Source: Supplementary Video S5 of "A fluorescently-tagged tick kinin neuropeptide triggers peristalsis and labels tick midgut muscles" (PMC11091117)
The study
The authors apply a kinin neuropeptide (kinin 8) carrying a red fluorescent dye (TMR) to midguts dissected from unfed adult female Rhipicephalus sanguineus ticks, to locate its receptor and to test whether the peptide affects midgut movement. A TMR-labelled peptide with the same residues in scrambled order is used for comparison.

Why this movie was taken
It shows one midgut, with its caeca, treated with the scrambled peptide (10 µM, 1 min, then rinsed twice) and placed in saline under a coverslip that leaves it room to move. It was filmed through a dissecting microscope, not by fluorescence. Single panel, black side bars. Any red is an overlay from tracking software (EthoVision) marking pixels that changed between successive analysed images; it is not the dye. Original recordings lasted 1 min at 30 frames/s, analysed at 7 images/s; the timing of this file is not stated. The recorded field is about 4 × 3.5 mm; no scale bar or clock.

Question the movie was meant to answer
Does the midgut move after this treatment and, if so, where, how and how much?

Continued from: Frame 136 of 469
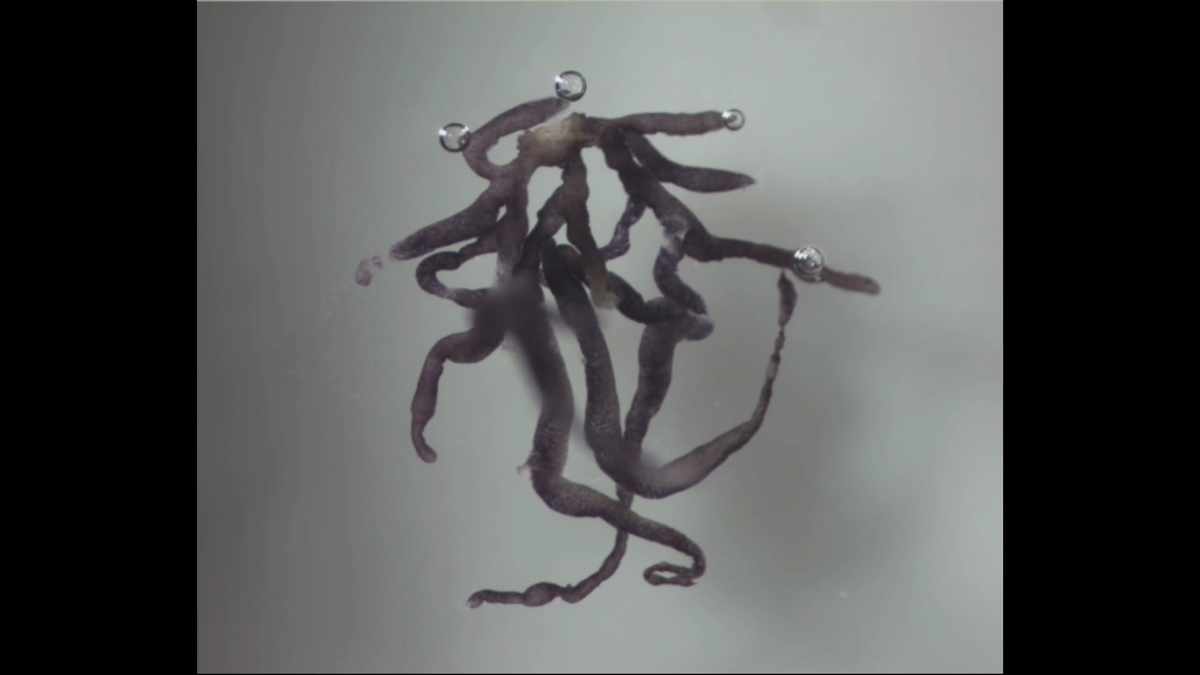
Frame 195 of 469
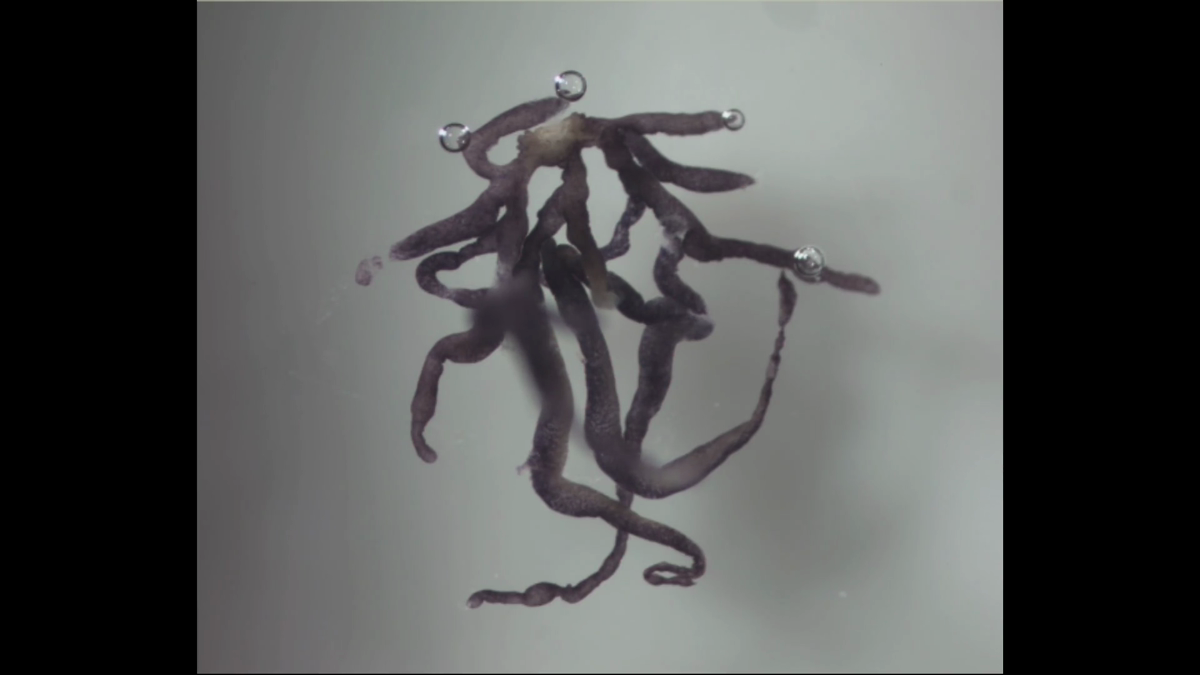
The midgut shows no contraction through this longer stretch, but its raised parts shift slowly. The soft strand beside the raised long caecum moves about 3 µm, mostly in one gradual step. The raised flank follows by a similar amount and the second raised loop by about 1 µm, while the ventriculus and the sharply focused caeca stay within half a micrometre. The tracker marks nothing, because the change is too slow for a comparison of successive images.

The raised segments move at about the same time and the focused tubes do not take part, so slow settling or a gradual change of height fits better than contraction; a slow change in muscle tone in those segments cannot be excluded. No rim or bead narrows, and no wave runs along any tube. The small piece of tissue lying free beside a short caecum's tip holds its place, so little fluid flow is disturbing the preparation.

If the recording runs for about a minute, some 15 seconds have passed since the abrupt step, with no repeat. The muscle mesh is probably relaxed or holding constant tone, as expected if the scrambled peptide leaves the kinin receptor inactive, though whether it could still respond is untested.

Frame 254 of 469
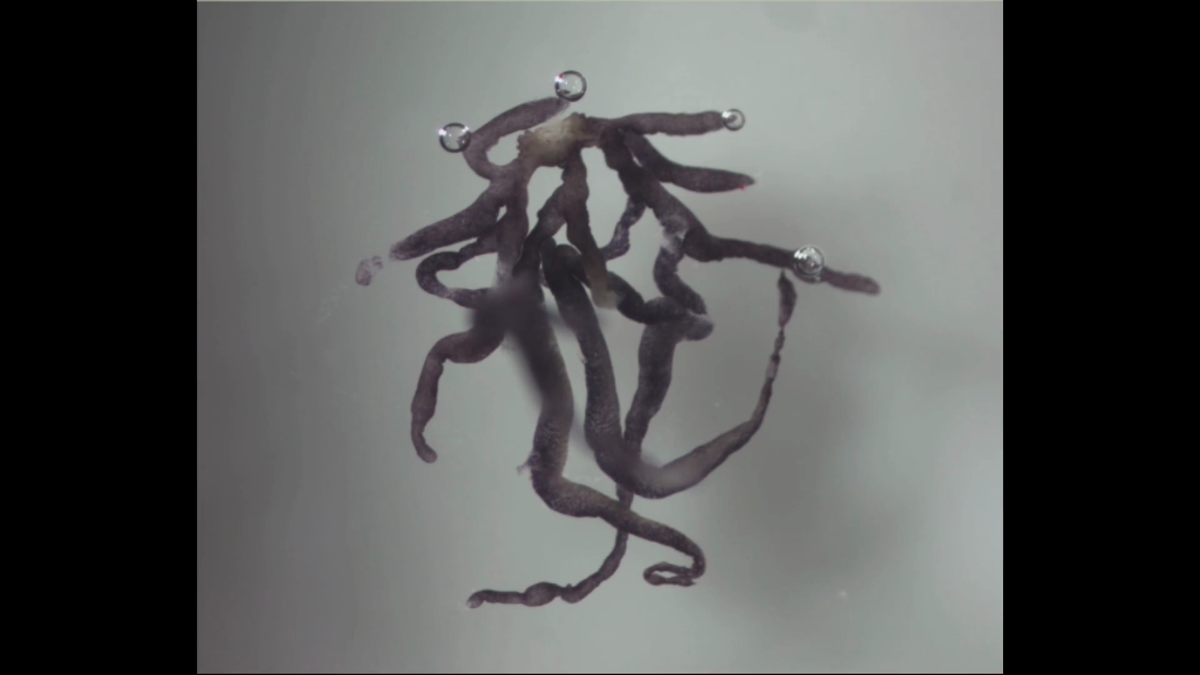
The midgut still shows no contraction, although slow creep of its raised parts continues: the soft strand beside the raised long caecum shifts by another 3 to 4 µm, while the ventriculus, the sharply focused caeca and the terminal hook stay within about a quarter of a micrometre. A shift confined to out-of-focus tissue fits settling or a change of height better than a muscle shortening that should also draw in neighbouring tubes.

Near the end the tracker marks the rims of air bubbles touching the gut and a few edges of the short caeca beside them. The bubbles have been slowly growing, so a growing bubble slipping against its caecum could nudge the tissue passively. The speck at the pointed blind tip of one short caecum also returns, at the same spot on the flank as near the start of the recording. The tip does not move measurably, so flicker or sway of the tiny tag there explains it better than a pull by longitudinal fibres.

The muscle mesh therefore still shows no coordinated activity, as expected if the scrambled peptide does not activate the kinin receptor, although its ability to contract remains untested.

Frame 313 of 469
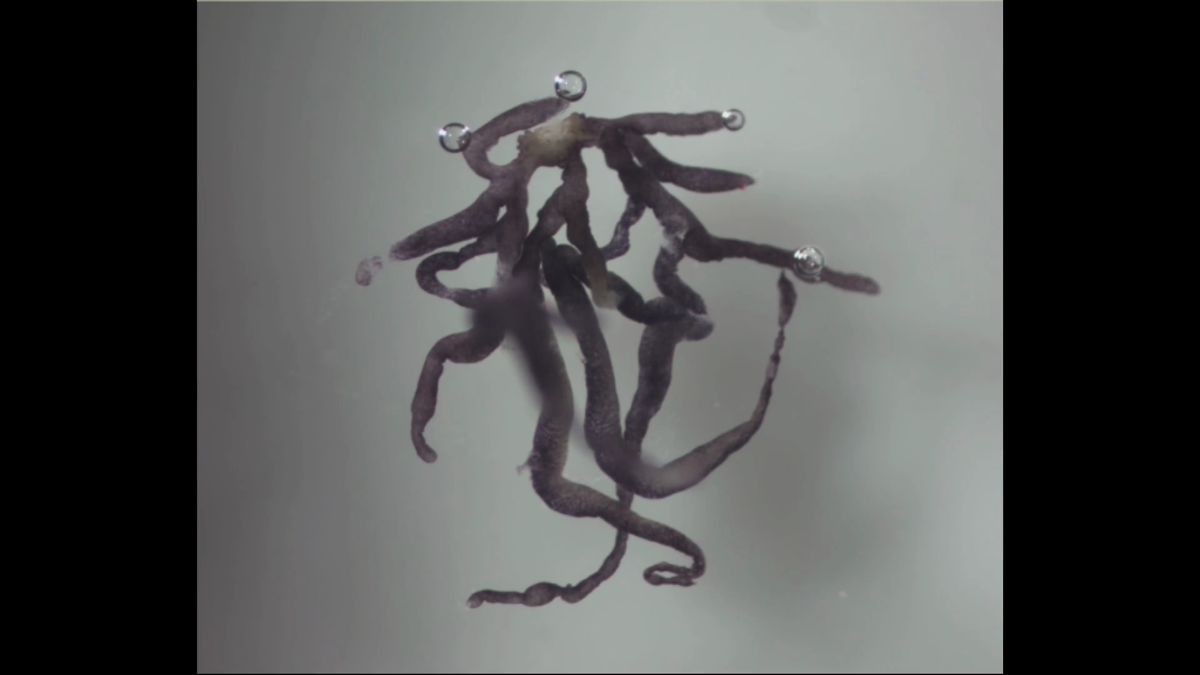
The midgut is disturbed for a moment but does not contract. Midway through the interval the tracker outlines the edges of many caeca at once, together with the rims of the air bubbles and, most strongly, the soft strand beside the raised long caecum. The ventriculus and the short caeca near the hub jerk by less than half a micrometre and the strand by about 2 µm; the hub is back within a few frames. The lower ends of the long caeca scarcely take part, so a jolt of the camera is unlikely. A nudge to the hub region fits better, perhaps from the bubbles, which are growing and touch the caeca there. A contraction in so many tubes should change their gaps and bends, and these stay the same.

A fainter set of marks on two short caeca and the bubble rims precedes this jolt, and scattered traces follow it. The speck on the flank of the pointed short caecum comes and goes at the same spot without any movement of the tip. No coordinated motility appears after the scrambled peptide.

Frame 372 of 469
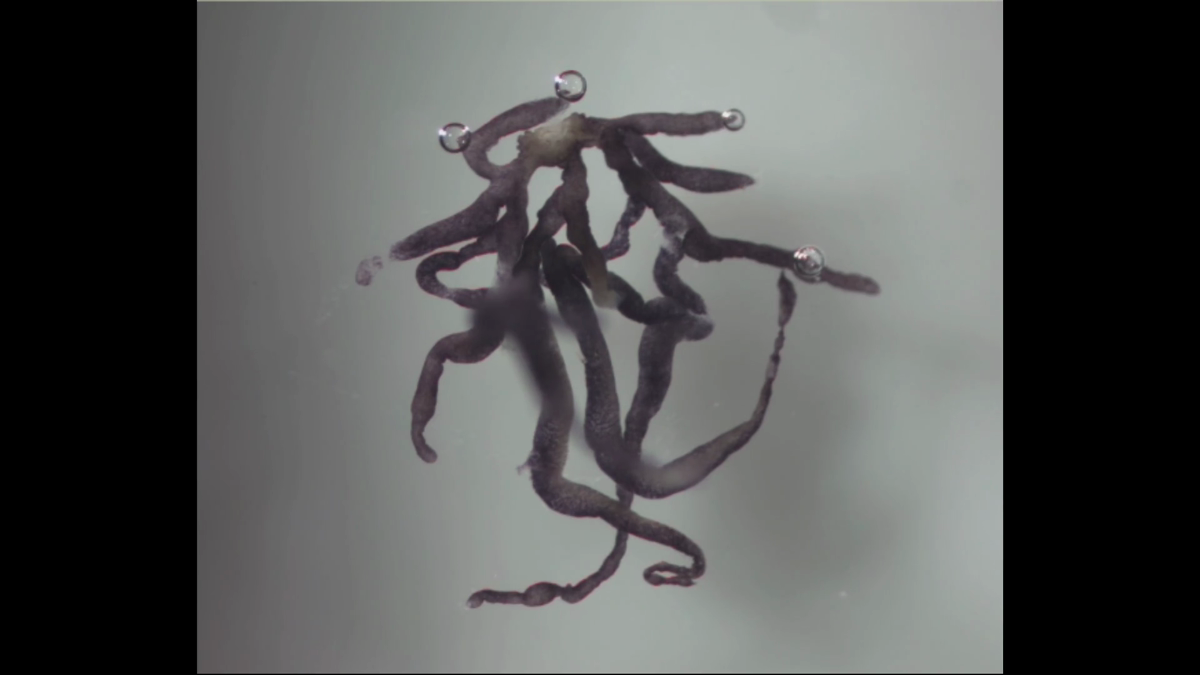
The midgut shows no contraction wave, but its raised region is restless. Twice in the middle of the interval the tracker marks little besides the soft strand beside the raised long caecum, the second time together with the bent caecum. In that second event the strand jumps by about 3 µm and largely returns within a few frames. A brief twitch of a gut segment there is possible; a loosely supported segment springing under a nudge would look the same.

At the end the tracker outlines the edges of most caeca and the bubble rims, its most widespread marking so far. The bent caecum shifts by about 1 µm, but the ventriculus, the beaded caecum and the focused long caeca move by no more than a few tenths of a micrometre, and every gap and bend persists. Contraction across so many caeca should have changed them, so another small jolt of the preparation fits best.

The speck on the flank of the pointed short caecum comes and goes without the tip moving, so it still cannot count as a twitch. The muscle mesh shows no coordinated activity, as expected if the scrambled peptide leaves the kinin receptor inactive.

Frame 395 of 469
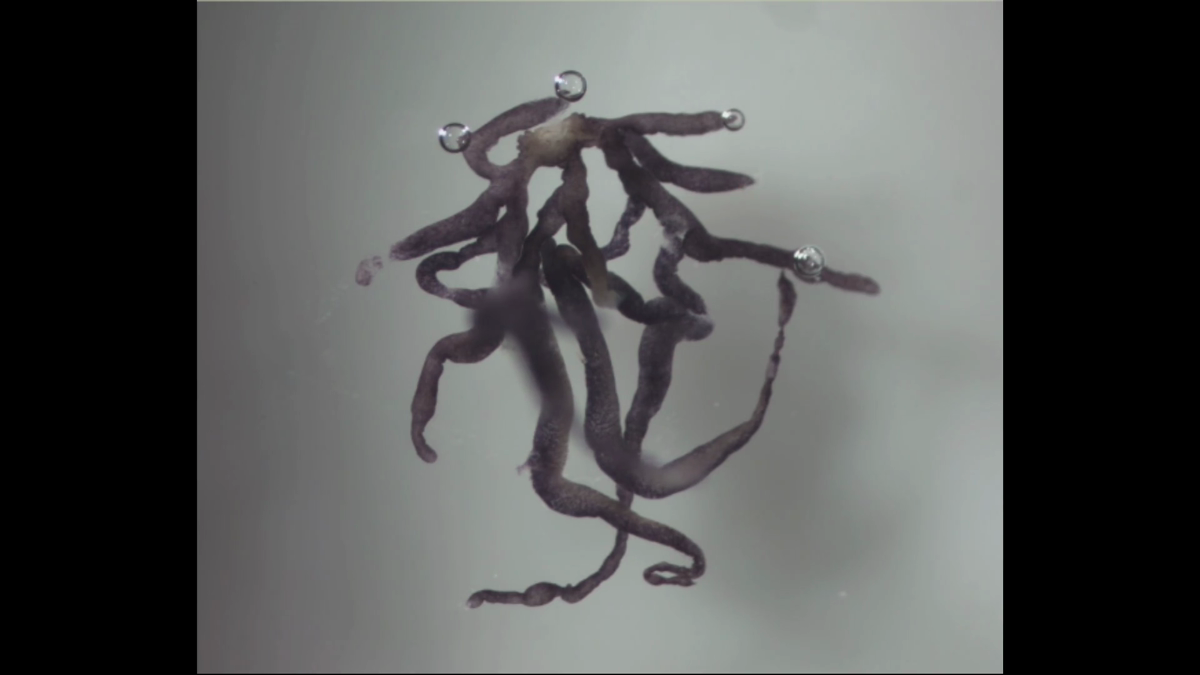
The midgut settles after the latest jolt. The edge marks along most caeca fade within a frame or two, return faintly for a moment on a few short caeca and bubble rims near the hub, and are then gone. The bent caecum slides back to about its former place, and the ventriculus, the bends of the short caeca and the gaps between tubes remain as they were. Muscle that had contracted across so many caeca would have had to relax and let the tubes re-lengthen, and no such recovery appears over roughly the next three seconds, if the recording runs for about a minute. This supports a brief shift of the preparation.

No caecum visibly twitches afterwards. In other visceral muscle, stretch can trigger contraction, but this disturbance was probably far too small to stretch the wall, so the lack of response says little about excitability. The muscle mesh is probably still relaxed or holding steady tone, consistent with a scrambled peptide that leaves the kinin receptor inactive.

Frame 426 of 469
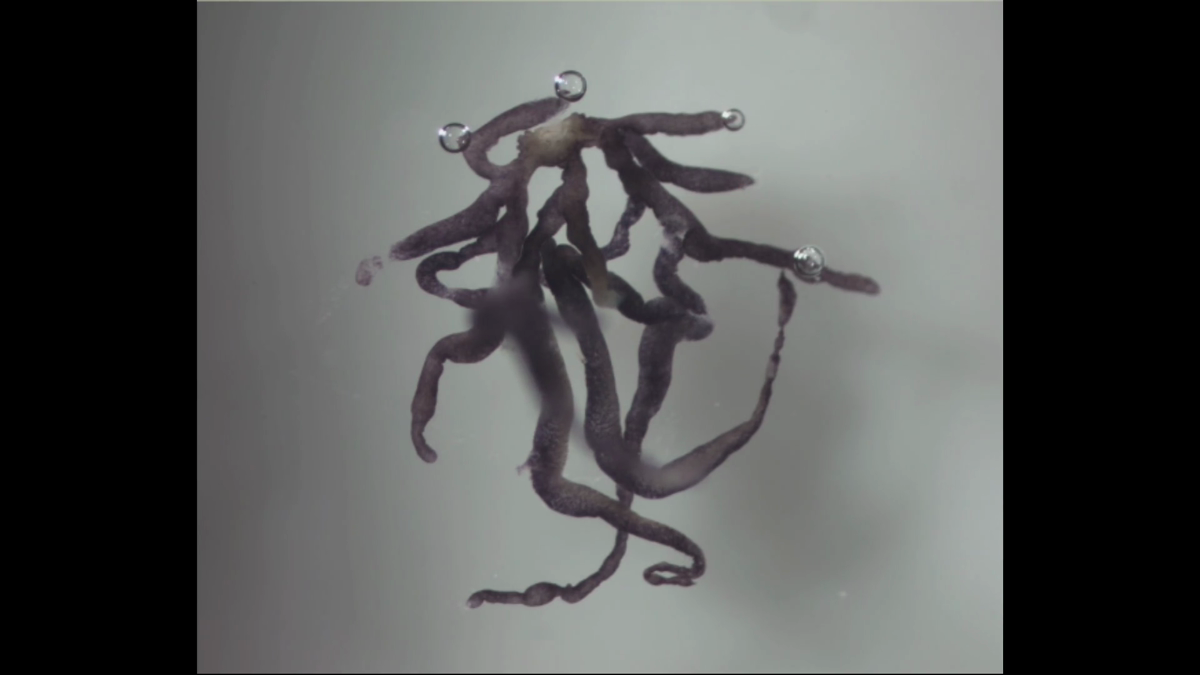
The midgut stays free of contraction: the ventriculus is still, no caecum visibly shortens, bends or narrows, and the tracker marks nothing at the sampled moments. The raised long caecum wanders slowly by about 2 µm and the second raised loop by less than 1 µm in the same direction, as they have done before, while the focused tubes stay put. This shared, slow movement fits a slight change of height or support better than muscle shortening.

If the recording runs for about a minute, some 46 seconds have now passed since the abrupt step of the raised caecum without a repeat as large; only smaller, brief shifts of the strand beside it have followed. Regular contractions of the muscle mesh, even slow ones, should have left some tube caught in a different shape by now, so a sustained rhythm large enough to move an outline is unlikely. The muscle is probably relaxed or holding steady tone, as expected if the scrambled peptide does not activate the kinin receptor, though loss of contractility after dissection would look the same.

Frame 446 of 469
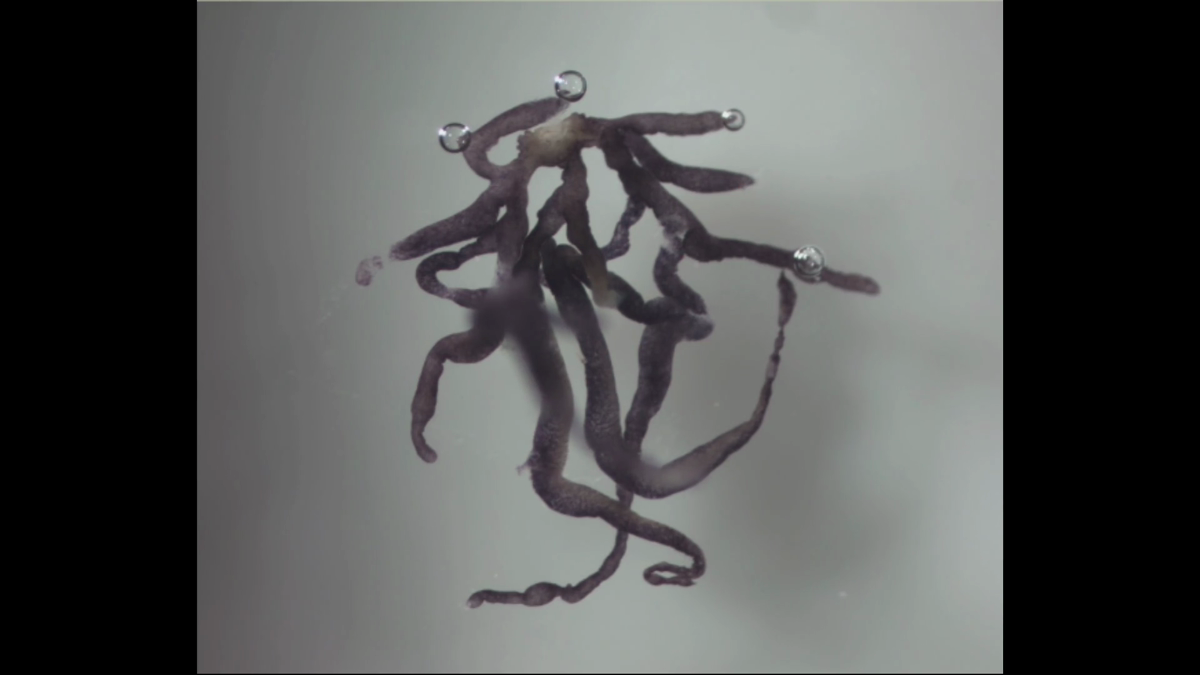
The midgut stays free of contraction, and the ventriculus and the caeca look as they did before. The pointed tip of the short caecum, where the tracker earlier placed an intermittent speck, keeps its outline and carries no clear mark. The beaded caecum nearby keeps its bead spacing and the small gap between its tip and the neighbouring tube, so neither longitudinal shortening nor squeezing by circular muscle is visible. Only the soft strand beside the raised long caecum creeps by another 2 µm or so.

Since the start, that creep has brought the strand about 15 µm from its first position and the ventriculus about 2 µm, while most focused caeca have moved by a micrometre or less. The bubbles touching the gut have grown by about 4% in radius over the same time and may be pushing on it; settling of raised tissue is also likely. Slow muscle tone is a weaker explanation, because no tube has narrowed or shortened visibly. So far the gut shows one abrupt local step that recovered, a few smaller shifts of raised tissue and no coordinated motility. Whether its muscle could still contract remains untested here.

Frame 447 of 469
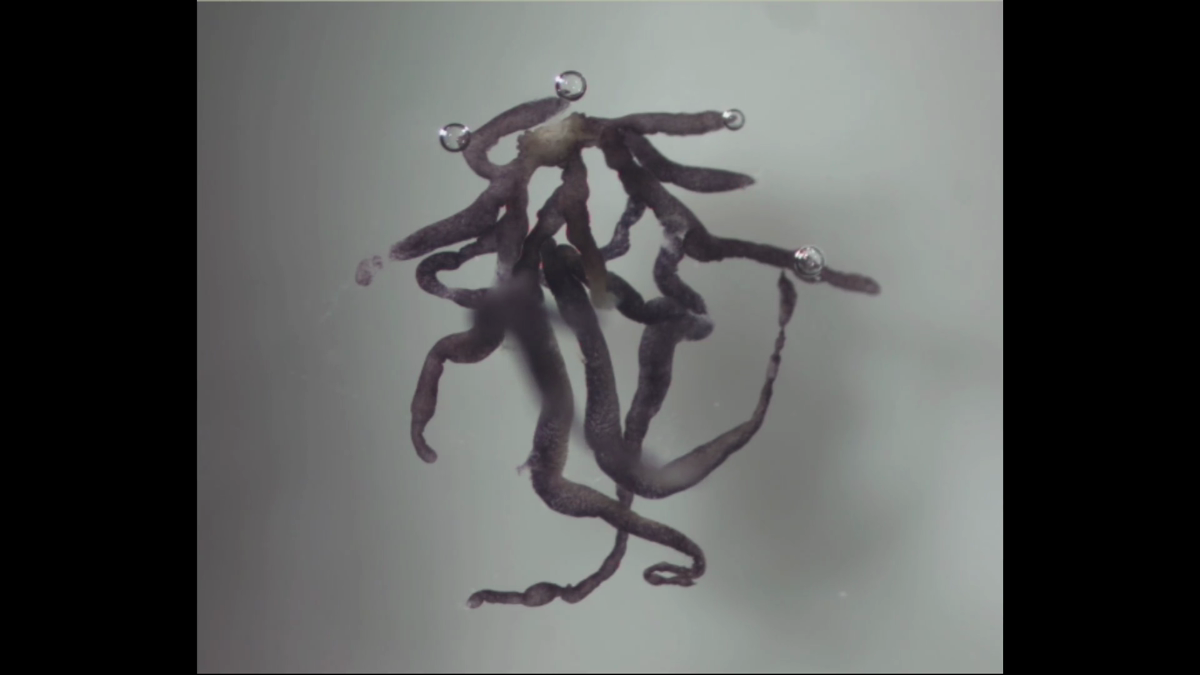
The midgut does nothing new here: the file has jumped back to the start of the recording. In a single frame the strand beside the raised long caecum, the ventriculus and the short caeca all return to their opening positions, each from its own direction. The bubbles, which had grown steadily for the whole recording, are back to their opening size. No muscle relaxation could undo a slow creep of about 15 µm everywhere at once, and none would shrink a bubble.

The thin, broken edges the tracker marks, mainly on caeca close to the ventriculus, come with this join and cannot be read as contraction. They do resemble the scattered marks on the very first frame, which supports a tracker start-up effect there too. From here the movie repeats behaviour already described, so it adds no evidence on motility after the scrambled peptide.

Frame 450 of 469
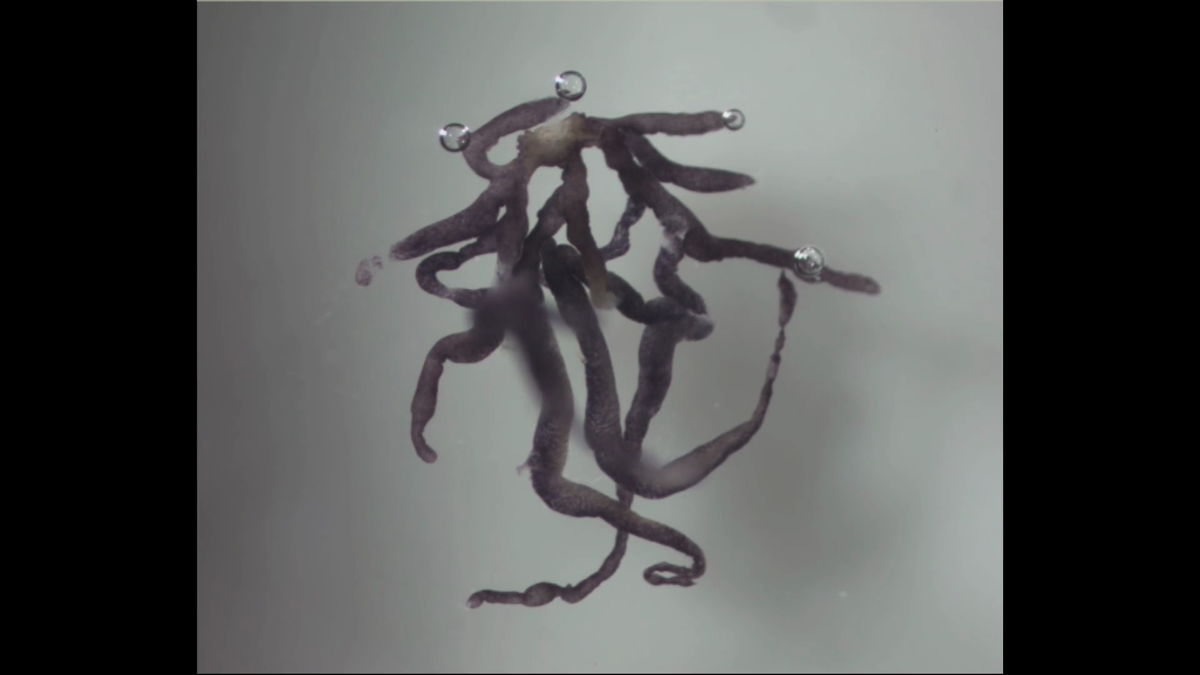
The midgut appears again in the opening seconds of the same recording, at rest. The edge marks near the ventriculus fade within a few frames, just as the scattered marks did when the movie began. The gaps between the tubes and their blind tips are those of the opening frames.

The fading therefore reports neither relaxation of a contracted tube nor recovery from a jolt; it is the tracker settling after the join. Nothing here adds to the evidence that this gut lacks coordinated motility after the scrambled peptide.

